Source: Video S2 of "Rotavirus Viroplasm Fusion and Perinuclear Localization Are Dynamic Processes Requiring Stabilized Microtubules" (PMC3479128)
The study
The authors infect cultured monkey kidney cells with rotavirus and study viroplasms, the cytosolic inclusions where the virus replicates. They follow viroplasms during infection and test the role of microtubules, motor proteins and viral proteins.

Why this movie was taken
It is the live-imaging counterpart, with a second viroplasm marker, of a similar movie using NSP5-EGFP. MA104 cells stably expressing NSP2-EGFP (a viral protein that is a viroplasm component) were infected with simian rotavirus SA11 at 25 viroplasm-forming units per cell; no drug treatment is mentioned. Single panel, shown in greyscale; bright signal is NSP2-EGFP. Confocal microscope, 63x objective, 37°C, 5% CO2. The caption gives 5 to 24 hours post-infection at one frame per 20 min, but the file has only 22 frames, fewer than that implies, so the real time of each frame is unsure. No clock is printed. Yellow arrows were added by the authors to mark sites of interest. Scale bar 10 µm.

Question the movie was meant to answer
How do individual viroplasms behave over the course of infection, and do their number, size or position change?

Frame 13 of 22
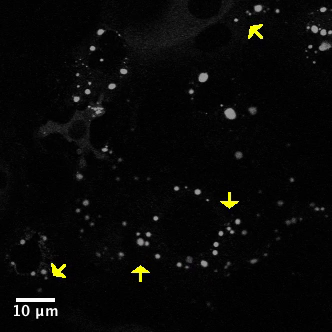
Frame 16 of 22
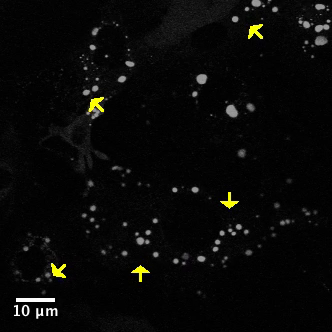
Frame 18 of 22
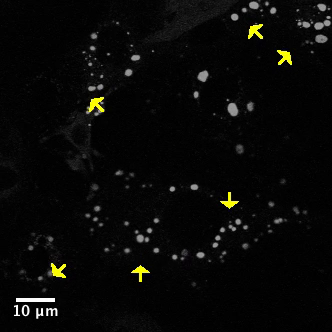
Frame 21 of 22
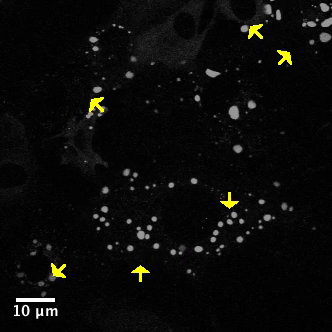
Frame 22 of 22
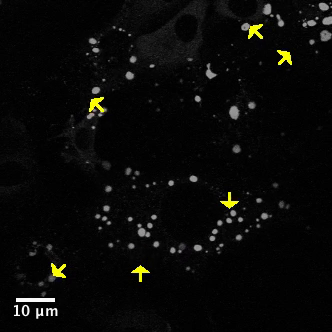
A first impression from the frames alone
A giant viroplasm stops behaving like a relaxing droplet: round, then angular, wedge and crescent with a knob. Seen: this body is compact and fairly round around frames 11-17, angular at 18, a sharp-cornered wedge at 19-20, a thin crescent at 21 and a crescent with a projecting knob at 22. Its projected area appears to fall. Over the same frames, small touching pairs elsewhere become single rounded bodies. Inference: corners that last several frames mean that the body has stiffened, is adhering to or wetting a surface, or is under sustained force. Late stiffening of large viroplasms is known from other work (PMC8561643), but a change from round to concave in one followed body is a more specific event. A change of optical plane or a merger with a small neighbour remains possible.

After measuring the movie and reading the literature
A round virus factory becomes a crescent
Late in rotavirus infection one large, round virus factory became a wedge and then a crescent within about an hour or two, a shape change that keeps going rather than freezing, but whose cause this movie cannot show.

The cause of this event is untested, and the one test available went against my first reading. Deciding it needs z-stacks, membrane and cytoskeleton labels, and an acute change of force; the file has one channel in one plane.

Viroplasms are rotavirus factories that behave as liquid droplets early in infection. A droplet left alone rounds up, so one that gains corners and a hollow side has been stressed, has met a surface, has merged, or is being cut at another height.

The shape change is real for one body. Of 15 bodies followed from frame 17 to 22 (4 more were lost), 2 went from near-round to an aspect ratio of at least 1.9, and only the reported one became wedge-shaped and then concave. It has solidity 0.94-0.97 in frames 11-17 and 0.71 at frame 22, with four thresholds agreeing. The other large body nearby stays compact. Area rises before it falls (85 to 102 to 79 px), so shrinkage is not shown.

The reader inferred stiffening, wetting or sustained force. Stiffening alone fits poorly, since the outline and long axis keep changing. A neighbouring cell changes shape and advances over the same frames, its edge going from 42 to 11 px away, and a second body beside that group stretches. That suggested pushing by neighbours. But across all followed bodies, 2 of 6 near and 1 of 9 far ones elongate (p = 0.53), with no correlation with distance. Two bodies right beside the neighbour stay round or become rounder. The first corners come at frame 18, before its advance. So local force or contact on this body remains my first choice at only 0.4, with no source identified.

Rivals are close. Focus height probably changed around frame 21, though the wedge is earlier. The knob, and the second body's dumbbell, may be small neighbours joining; a cluster the authors mark for fusion gives a similar signal.

Video S1 has no clear repeat (0 of 1). Figure S2A prints the wedge at 19-19.6 h without comment, while the text uses the movie for fusion. Figure 3 shows non-round viroplasms by electron microscopy.

The nearest paper, PMC8561643, already reports less spherical, slower-exchanging late viroplasms; PMC5498545 reports barrier deformation of rabies factories. What is left is one followed body going from round to crescent: a small, real example of a known kind.

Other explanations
(a) Optical-section or tilt change, about 0.25. For: single plane, height evidence at frames 21-22, more objects from 34 to 47. Against: the wedge is already there at 19-20, before the frame-21 change; a single convex body cannot give a concave section, though a lobed body could show different sections.
(b) Merger or overlap with a small body, about 0.2. For: dim necked knob at 22, area rise at 19; the far body with aspect-ratio gain, at (140,239) (1.07 to 1.72, solidity 0.73-0.83), lies in a cluster the authors mark for fusion, so touching pairs do give this signal. The (273,10) dumbbell may also be a pair. Against: no touching neighbour is resolved in frames 18-21.
(c) Stiffening or ageing alone, about 0.1. For: corners persist across frames; late viroplasms are less spherical and recover more slowly (PMC8561643). Against: ageing alone does not turn a round body into a crescent, and the shape keeps changing; bodies elsewhere become rounder. It may still slow relaxation.
(d) Wetting of nucleus, ER or a vesicle: included in the main explanation as contact; not separable without another label.
(e) Noise, saturation or compression, under 0.05: four thresholds agree and peers are stable.

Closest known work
NEAREST: PMC8561643 (opened, passages). Same: rotavirus viroplasms lose sphericity and recover more slowly after bleaching late in infection; large ones are irregular and resist diols. Differs: population measures, read as loss of fluidity; no single body followed from round to concave in the passages read.
PMC5498545 (opened, passages). Same idea: a viral factory (rabies Negri body) deforms reversibly at a physical barrier and loses roundness where it meets membranes. Differs: another virus; the barrier is a vesicle passing through.
PMC11125917 (opened, passages): review of cytoskeleton and viroplasms; no such event found.
PMC9472636 (opened, passages): actin and VP4 in viroplasm assembly; no such event found.
PMC13039813 and PMC11862009 (abstracts only): actin changes condensate shape; confinement alters nuclear condensates.
LEFT AS NEW: one followed late viroplasm going from round to wedge to crescent. That late viroplasms are non-round is known.

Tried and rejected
- Neighbour movement as a general cause: NOT supported. 2 of 6 near versus 1 of 9 far, p = 0.53; rank correlation -0.07. The earlier draft's title and probability were narrowed for this.
- "Distant bodies are unchanged": withdrawn. One far body gains elongation (probably a touching pair) and several change by becoming rounder.
- Saturation or threshold artefact: rejected.
- Identity swap for the reported body: rejected by tracking with no nearby candidate.
- Simple fall in area: not upheld.
- Focus as the whole cause: not excluded; the wedge precedes the clearest shift.
- Repeat in Video S1: none found by eye and solidity screen.

